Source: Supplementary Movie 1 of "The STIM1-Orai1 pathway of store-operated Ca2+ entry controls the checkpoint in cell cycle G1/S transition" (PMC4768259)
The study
The authors synchronise cultured cells at different cell cycle stages and examine store-operated calcium entry, the calcium influx across the plasma membrane that follows emptying of the endoplasmic reticulum (ER) store, and its relation to cell cycle progression. STIM1 is an ER calcium sensor.

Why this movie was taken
It records STIM1 near the plasma membrane in cells at G1/G0 phase; a companion movie records cells at S phase. In the paper's protocol, G1/G0 cells are obtained by 72 h without serum. The cells are human cervical cancer SiHa cells stably expressing EGFP-STIM1 (green). TIRF microscopy shows only fluorescence within about 100 nm of the plasma membrane. Thapsigargin, which blocks the SERCA pump and so depletes ER calcium, is added at 2 min to a final 2 µM. Single panel; one frame every 5 s for about 10 min, exposure 300-500 ms; clock at lower left in min:s. Scale bar 10 µm.

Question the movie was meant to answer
Does the EGFP-STIM1 signal near the plasma membrane change after thapsigargin in G1/G0 cells, and if so how, where and with what time course?

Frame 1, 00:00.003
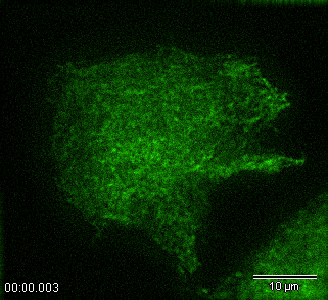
EGFP-STIM1 in this serum-starved SiHa cell is in its resting distribution, spread through the ER with the calcium store presumably full, since thapsigargin is still two minutes away. STIM1 spans the ER membrane. Work in other cells shows that its luminal EF-hand holds calcium while the store is full, keeping the protein folded and inactive; when calcium falls, STIM1 oligomerises, extends its cytosolic part and is trapped at ER–plasma membrane junctions, where it gathers and opens Orai1 channels. SERCA normally offsets the ER's steady calcium leak, so blocking it lets the store drain without any receptor signal. The experiment asks whether G1/G0 cells then move STIM1 to the membrane.

Now the sensor forms a faint, grainy mesh with short streaks across the cell's footprint, and no discrete clusters stand out. Because TIRF sees only about 100 nm, this signal is STIM1 in ER already lying close to the membrane, not the whole ER. The streaks are probably ER tubules, perhaps aligned with microtubules, which STIM1 tracks through EB1 in other cells. STIM1 is clearer in the narrow protrusion and at the lobe's fibrous edge, where thin cytoplasm may hold the ER near the membrane. A neighbouring cell also expresses it.

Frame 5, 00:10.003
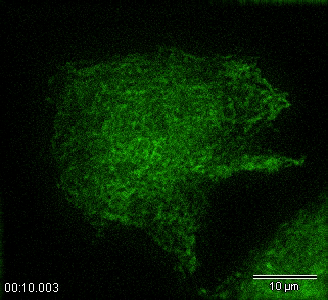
STIM1 stays in its resting state over these ten seconds, as expected with SERCA still working and thapsigargin almost two minutes away. The sensor keeps the same overall distribution: a diffuse mesh under the cell body, clearer strands at the fibrous edge of the lobe and in the protrusion, and no clusters of the kind that store depletion produces in other cells.

Within that steady pattern, individual strands do not all stay put. Under the cell centre the fine mesh reads differently from frame to frame, with short strands and small loops now easier to pick out, while the coarser strands at the lobe edge hold their place. This is probably ER tubules sliding and rearranging close to the membrane, though noise and a slight focus change could give a similar effect. The signal is also slightly dimmer in both this cell and its neighbour, which suggests bleaching or focus rather than STIM1 leaving the membrane.

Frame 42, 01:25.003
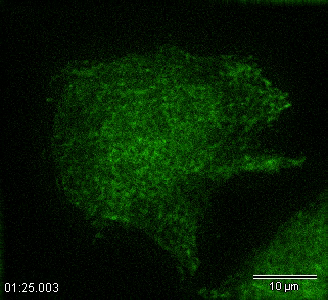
STIM1 remains broadly in its resting distribution through this pre-drug interval, although its near-membrane signal is not flat: it falls by about a fifth over the first 45 s and then levels off. The neighbour loses only about 5%, so bleaching or focus alone may not explain the drop; some ER carrying STIM1 may also have drawn back from the membrane. The level from about 01:00 is therefore the usable baseline, and even then the ER is not static. Lobe-edge strands that had seemed fixed remodel: the long filaments along the lower edge shorten and thin, leaving short segments and small spots, most clearly by 01:25. Beneath the cell body the mesh looks grainier, and one bright spot appears by 00:35, persists to about 01:00 and then fades into the mesh.

The ER tubules are probably retracting, sliding or dipping in and out of the thin layer TIRF can see, perhaps as STIM1 loses its hold on growing microtubule tips. The spottier texture could hint at early clustering, but thapsigargin is still 35 s away, the spots are faint, and the mesh between them has not cleared. Spontaneous ER remodelling or a small focus change is likelier than store depletion.

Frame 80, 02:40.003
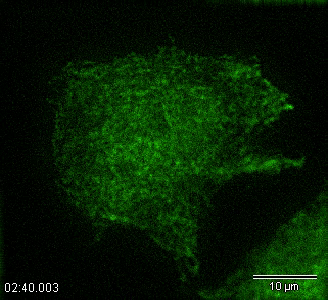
STIM1 has not yet gathered into clusters 40 s after thapsigargin, so the store is probably still draining. Blocking SERCA opens no release channel; it only exposes the ER's slow passive leak. In other cells, STIM1 oligomerises cooperatively only once luminal calcium has fallen well below its resting level, so a lag is expected. Here the sensor still forms a continuous mesh under the cell body, without scattered spots or clearing between them, and neither this cell nor its neighbour shows a clear sustained rise in signal.

The ER carrying STIM1 keeps remodelling. A thin strand under the cell centre is faintly visible before the drug and stays in place afterwards, an ER tubule forms a small loop at the tip of the lower lobe by 02:15, and strands at the cell margin look sharper by 02:40. The bright spot at the tip of the upper lobe was already strengthening by 02:00, so it is not good evidence of a drug response. The mesh blurs around 02:00 and then recovers, so some of the later sharpness may be refocusing.

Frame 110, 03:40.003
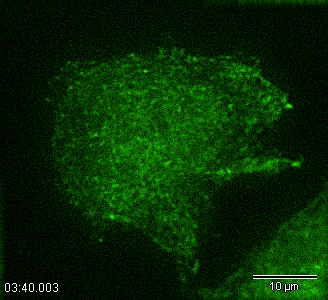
STIM1 is probably beginning to cluster, about 90 to 100 s after SERCA was blocked, which fits a store that empties slowly through its leak. For most of this minute the sensor keeps its mesh. From about 03:20 to 03:30 the strands along the upper margin start to break into beads, and by 03:40 small puncta stand out there, in the upper lobe, and at the base and tip of the protrusion. A wispy extension below the cell is also reduced to one dot, and the thin central strand has faded into the mesh. This pattern suggests that STIM1 is oligomerising and leaving ER tubules to be held at membrane junctions, perhaps first where thin cytoplasm already keeps the ER close.

Under the cell centre, puncta are still few and the mesh has not cleared, so the change is early and partial. The flash at 03:40 lifts the cell-free background too, but with that background subtracted the near-membrane STIM1 signal has climbed about 15% above its pre-drug level, against about 5% in the neighbour. This is a first hint of recruitment, though focus could contribute. Earlier spots came and went, so these must persist and grow to confirm a response.

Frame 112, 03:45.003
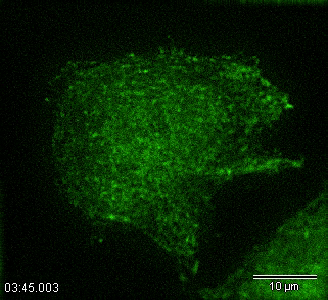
STIM1 has changed little in these five seconds, but most of the marginal puncta pass a first, short test of persistence. Spots along the upper margin and in the upper lobe stay in place, as does the isolated dot below the cell. This is what STIM1 held at fixed ER–plasma membrane junctions should look like, whereas sliding tubules would tend to shift. At the lower edge, a short streak now reads more clearly as two spots, which fits STIM1 gathering from a tubule into clusters.

The protrusion is less convincing: the spot at its base remains, but the one at its tip fades into a strand, so that earlier spot may have been a moving tubule rather than a stable cluster. Under the cell centre the mesh flickers without clearing or forming lasting puncta, and overall signal does not rise. STIM1 activation, if this is its start, is therefore still partial and mostly peripheral, probably because the store is still draining.

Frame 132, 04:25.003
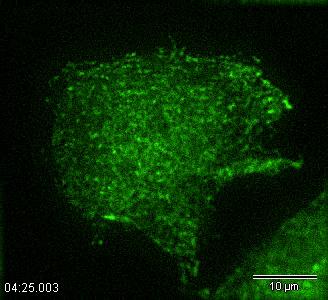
STIM1 clustering now appears to spread from the margin to the membrane under the cell body, about two minutes after SERCA block. The central mesh stays mostly diffuse until 03:55. From 04:05 several small puncta appear there, hold their positions and are clearer by 04:25. That persistence favours STIM1 oligomers trapped at ER–plasma membrane junctions over passing tubules, and the delay fits cooperative oligomerisation as the store drains. Puncta in the upper lobe also strengthen, especially at its tip, and the neighbouring cell gains spots.

Near-membrane STIM1 is rising with this. After a level stretch to about 04:00 it climbs quickly, and by 04:25 it stands about a third above its pre-drug level, while the cell-free background stays low. The neighbour, which also received thapsigargin, gains only about 15%. Sharper focus could explain a shared part of the rise, but the larger gain here fits ER and its STIM1 moving toward the membrane. Activation is still partial: mesh remains between puncta, and strands persist between the lobe and the protrusion, so much STIM1 is probably still in ER tubules. At the lower edge, the two spots I read as clusters forming from a tubule now lie on one bright, continuous streak, so that reading was premature.

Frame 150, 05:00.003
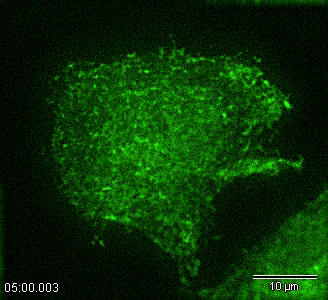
STIM1 keeps moving to the membrane between two and three minutes after SERCA block. Its near-membrane signal climbs from about a third to nearly a half above the pre-drug level, roughly twice the neighbour's gain. The flash at 05:00 also lifts the cell-free background, but the frames before and after it, and the background-subtracted signal, show the same climb. The rise is steeper at the upper and lower lobes than under the cell centre, as expected if thin peripheral cytoplasm brings ER to the membrane most readily.

STIM1 is also concentrating. One punctum near the base of the upper lobe emerges at about 04:40, holds its place and brightens to 05:00, as expected if a junction is trapping oligomers. Under the cell centre, some puncta fade back into the mesh, but a bent strand and a compact spot stay in place. The upper lobe and the lower lobe near its tip fill with short strands and small loops as well as spots, so part of the STIM1 is probably still spread along ER tubules. The streak along the lower edge shortens and dims, and the protrusion reads as a continuous strand. Activation is therefore advancing but incomplete, perhaps because the store is still draining.

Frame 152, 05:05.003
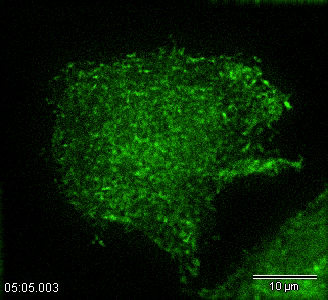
STIM1 changes little over these five seconds, so its activation still looks partial about three minutes after SERCA block. The structures that stand out mostly hold their places: the punctum near the base of the upper lobe, the bright spot at that lobe's tip, and the streak along the lower edge. Under the cell centre, a short rod and a small bent strand also persist. The puncta fit STIM1 held at ER–plasma membrane junctions, but the elongated shapes are more likely stable stretches of ER tubule close to the membrane, so staying put does not by itself identify a cluster.

The central mesh looks slightly patchier, with darker gaps, as it would if STIM1 were starting to gather out of it. However, the cell, its neighbour and the cell-free background all dim together, reversing the brightening at 05:00. The gaps may therefore only reflect less background haze, and the dimming is not evidence that STIM1 is leaving the membrane.

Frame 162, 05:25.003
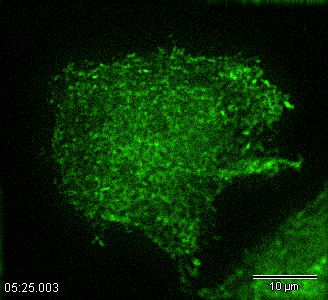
STIM1 at the membrane has risen broadly by about 3 min 25 s after SERCA block, to roughly one and a half times its pre-drug level, though the climb is slowing. Even under the cell centre the signal is up by about a third; in the upper lobe it is up by more than three quarters. The neighbour is up by about a quarter, so some of the gain may be shared, through its own response to thapsigargin or through focus. More STIM1-bearing ER therefore probably lies within reach of the membrane, but most of the added sensor stays in mesh and short strands rather than in clean clusters.

The most convincing local change lies between the upper lobe and the protrusion: an oblique ER strand shortens toward a compact spot by 05:20 to 05:25, and a second spot just above it becomes distinct by 05:15 and stays. This is what STIM1 oligomers collecting from a tubule into membrane junctions would look like, though a tubule retracting or tilting out of the TIRF layer could do the same. The punctum near the base of the upper lobe holds both its place and its brightness, which supports trapping at a junction. The central mesh reads as continuous again, so the patchiness at 05:05 was not the start of clearing.

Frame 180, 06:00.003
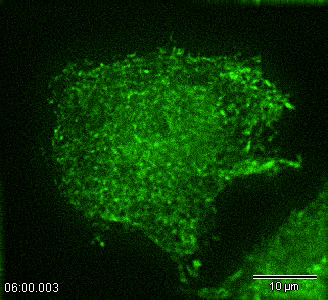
Four minutes after SERCA block, near-membrane STIM1 is levelling off at about one and a half times its pre-drug level, as if the supply of STIM1-bearing ER reaching the membrane were reaching its limit. The gain is greatest at the edges: the upper lobe approaches twice its starting level, while the cell centre gains little more than a third. At the tip of the lower lobe a compact spot builds up and stays. The punctum near the base of the upper lobe holds its place and brightness throughout, making it a good candidate for STIM1 oligomers held at an ER–plasma membrane junction. The lower spot between the lobe and the protrusion lengthens again into an oblique streak by 06:00, so I was too quick to read it as a tubule collapsing into a cluster.

Under the cell centre, STIM1 remains in a continuous mesh with few lasting concentrations: the bent strand, clearer from about 05:45, a compact spot beside it, and another bent strand higher up at 06:00. The flash at 06:00 lifts the cell-free background too, so the grainier lower body in that frame adds nothing. More STIM1 at the membrane without clean central clusters suggests that ER reaches the membrane but oligomers are poorly retained there, or that the store is still draining; STIM1 alone cannot distinguish these.

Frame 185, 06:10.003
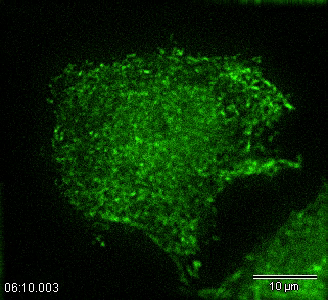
STIM1 stays raised at the membrane, about half above its pre-drug level, a little over four minutes after SERCA block, but it still lies mostly in the ER network rather than in clean junctional clusters. The mesh under the cell body stays continuous. One short bent strand there tightens to a compact spot by 06:05 that persists at 06:10, while the higher one straightens into a broken, beaded row. Either could be STIM1 beginning to gather along a tubule, but a tubule shifting within the TIRF layer would look the same.

At the periphery, the sensor more clearly outlines ER: small loops at the cell margin, a nearly continuous strand along the edge of the upper lobe to its tip, and a thinner streak between lobe and protrusion. The punctum near the upper lobe's base holds its place and most of its brightness, with a small loop now visible beside it, so it may be a junction on a looping tubule. The background haze falls by 06:10, reversing the flash at 06:00, so neither the sharper detail nor the dimmer raw signal shows STIM1 moving to or from the membrane in these ten seconds.

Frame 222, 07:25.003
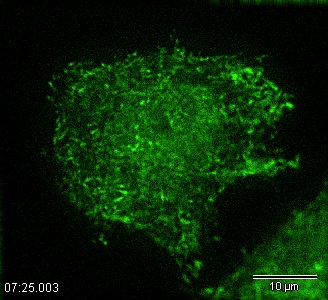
STIM1 is now gathering into more lasting structures over five minutes after SERCA block, while the total near the membrane holds at about one and a half times its pre-drug level. A steady total with a coarser pattern means that STIM1 already at the membrane is being rearranged, rather than more arriving. In the lower body, two compact spots present by 06:20-06:35 lengthen into short rods and hold roughly the same place to 07:25, while curved strands appear nearby. Near the centre, the bent strand that had tightened by 06:10 fades by 06:35, so it was not a lasting cluster, but a group of spots builds there from 06:45. Toward the cell's edges the structures stand out more strongly against the mesh, as if STIM1 were concentrating out of it.

Many of these structures are rods or loops, so STIM1 is probably accumulating in ER stretches held against the membrane, though tubules settling into the TIRF layer could look similar. In fixed SiHa cells, super-resolution imaging shows STIM1 aggregating into trabecular shapes toward the periphery within 10 min of thapsigargin (PMC8602801). Others remain transient: one upright rod branches, then dims. Much of the central mesh persists, and the neighbour stays mostly diffuse apart from a few edge spots.

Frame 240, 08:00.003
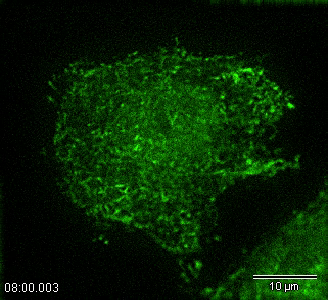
Near-membrane STIM1 begins to fall six minutes after SERCA block, losing a little over a tenth from 07:25 to 08:00, but its concentrated structures remain. The neighbour falls by about the same fraction, so bleaching or focus is likelier than STIM1 leaving the membrane, and the signal is still about 30% above its pre-drug level. Beneath the cell centre, two or three compact spots from the group that built up after 06:45 hold their places throughout, which makes them the best candidates there for STIM1 oligomers held at ER–plasma membrane junctions. Their neighbours fade, however, and nothing new accumulates around them. A short strand nearby opens into a V by 07:55, as a branching ER tubule would.

In the lower body and lower lobe, rods and curved strands increasingly join into small rings and polygons by 08:00. This resembles a tubular ER network flattened against the membrane, so the rods I took for sites of STIM1 accumulation may be mainly ER tubules. Near the upper lobe's tip, strands look more beaded, which could be local clustering. The central mesh dims without clearing.

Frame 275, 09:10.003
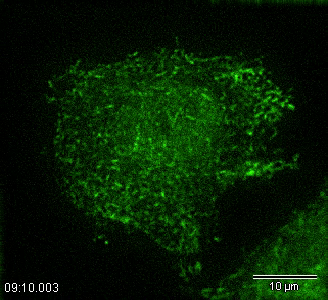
Seven minutes after SERCA block STIM1 is arranged in shorter, more scattered concentrations, while the diffuse signal between them fades. The near-membrane signal drops to about 15% above its pre-drug level by 09:10. The neighbour dims in step, so bleaching or focus probably explains most of this, rather than STIM1 leaving the membrane. The network breaks into shorter pieces, some of which settle. In the lower body and lower lobe, the rings and polygons dissolve from about 08:35 into scattered dots and short rods by 09:10, and the protrusion's continuous strand becomes a row of uneven beads. STIM1 gathering into patches along tubules could do this, but so could tubules breaking contact with the membrane.

Some sites release STIM1: the punctum near the base of the upper lobe, in place since about 04:40, fades out between 08:00 and 08:40. Others gain it. Under the cell centre, two short rods appear by 08:35–08:45 and hold their places, while the V fades and returns at the same site. A spot between the upper lobe and protrusion strengthens again from about 08:35. These may be ER stretches tethered at the membrane. The compact central spots I favoured as junctional clusters now align in an upright strand, so they may be tubule.

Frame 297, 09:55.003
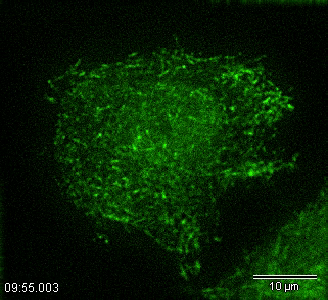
STIM1 ends the recording more concentrated than it began, almost eight minutes after SERCA block, with little extra total signal left. Near-membrane STIM1 is level at about 15-20% above its pre-drug value, while the neighbour sits slightly below its own, so a modest gain specific to this cell probably remains beneath the shared dimming. Under the cell centre, a sideways strand links the upright strand to a compact spot by 09:30-09:40, then the upright strand breaks into bright dots by 09:55. STIM1 may be gathering along a tubule, but tubule sections leaving the TIRF layer would look the same. That compact spot holds its place throughout, so I was too sweeping in assigning all the central spots to the strand; it remains a candidate junctional cluster.

Elsewhere, ER tubules keep remodelling: the V and a nearby rod persist to the end, fainter at 09:55, a rod higher up becomes an arc, and small rings reappear in the lower body. The outer cell is now filled with short rods and dots, mesh remains under the centre, and the neighbour shows a few rods near its edge. In this G1/G0 cell STIM1 has responded, but mostly as short ER stretches rather than clean junctional clusters, perhaps because junctional trapping is limited; incomplete store depletion is not excluded.

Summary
STIM1 spans the ER membrane and senses luminal calcium. In other cells, store loss makes it oligomerise and gather at ER–plasma membrane junctions, where it opens Orai1 channels. Before thapsigargin, STIM1 lies in a fine mesh of near-membrane ER that already remodels; its signal falls by about a fifth in the first 45 s, then holds level. After SERCA block at 02:00, upper-margin strands become beaded from about 03:20, with a slight rise in signal. From about 04:00 near-membrane STIM1 climbs quickly, to about one and a half times its pre-drug level by 05:25–06:00, and stays there to about 07:20. The gain is greater at the edges (about 65%; nearly 90% in the upper lobe) than under the centre (about 37%). The signal then falls, in step with the neighbour, to about 15–20% above the pre-drug level. Meanwhile STIM1 coarsens steadily into short rods, rings and spots, and this continues as the signal fades. Diffuse mesh persists under the centre.

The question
Yes. After thapsigargin, EGFP-STIM1 near the plasma membrane both rises and redistributes. Marginal beads appear after 80–100 s (03:40), the main rise runs from two to nearly four minutes after the drug, and concentrations that stay put for a minute roughly double by the end. The response is strongest at the periphery. The structures do not lock into place, however: the pattern seen one minute apart is no more alike than before the drug. The companion S-phase cell differs: bright, round, discrete puncta spread across it from about 05:00–06:00, and its pattern becomes clearly more fixed. The G1/G0 cell therefore responds, but with less stable, less discrete clustering. The neighbour's signal rose by about a quarter, so focus may account for part of the gain. One main cell per phase, no vehicle control and no calcium measurement limit the comparison.

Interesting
First, STIM1 forms rods, rings and branches more than round puncta (06:10, 09:55). In fixed SiHa cells, super-resolution imaging shows STIM1 aggregating into trabecular shapes toward the periphery after thapsigargin, and its delivery to the membrane needs microtubules (PMC8602801). Here it may remain partly on ER tubules rather than being fully trapped. The shapes are clear; the mechanism is a guess. An ER luminal marker, EB1 and a junction marker, with and without an EB1-binding mutant, would test it.

Second, near-membrane STIM1 rises before most of the coarsening appears (05:00–06:00 against 06:20–09:55). ER may spread along the membrane first and STIM1 concentrate within it afterwards; in fibroblasts, STIM1 expands cortical ER sheets after store depletion (PMC4406124). I am moderately sure of the order, but focus could contribute to the rise. An ER marker imaged beside STIM1, with a focus reference, would separate the two.

Third, the structures keep remodelling in this cell. In HEK293 cells, store depletion reduces the mobility of STIM1-labelled ER near the membrane (PMC6408583), and the S-phase cell fits that. Weak trapping in G1/G0 is one explanation; slower store depletion is another. Tracking STIM1 in many cells of each phase with an ER calcium sensor would distinguish them. A few sites do hold: dots outside the lower margin persist from 03:40 to 09:55, perhaps in ER kept in a retraction fibre.

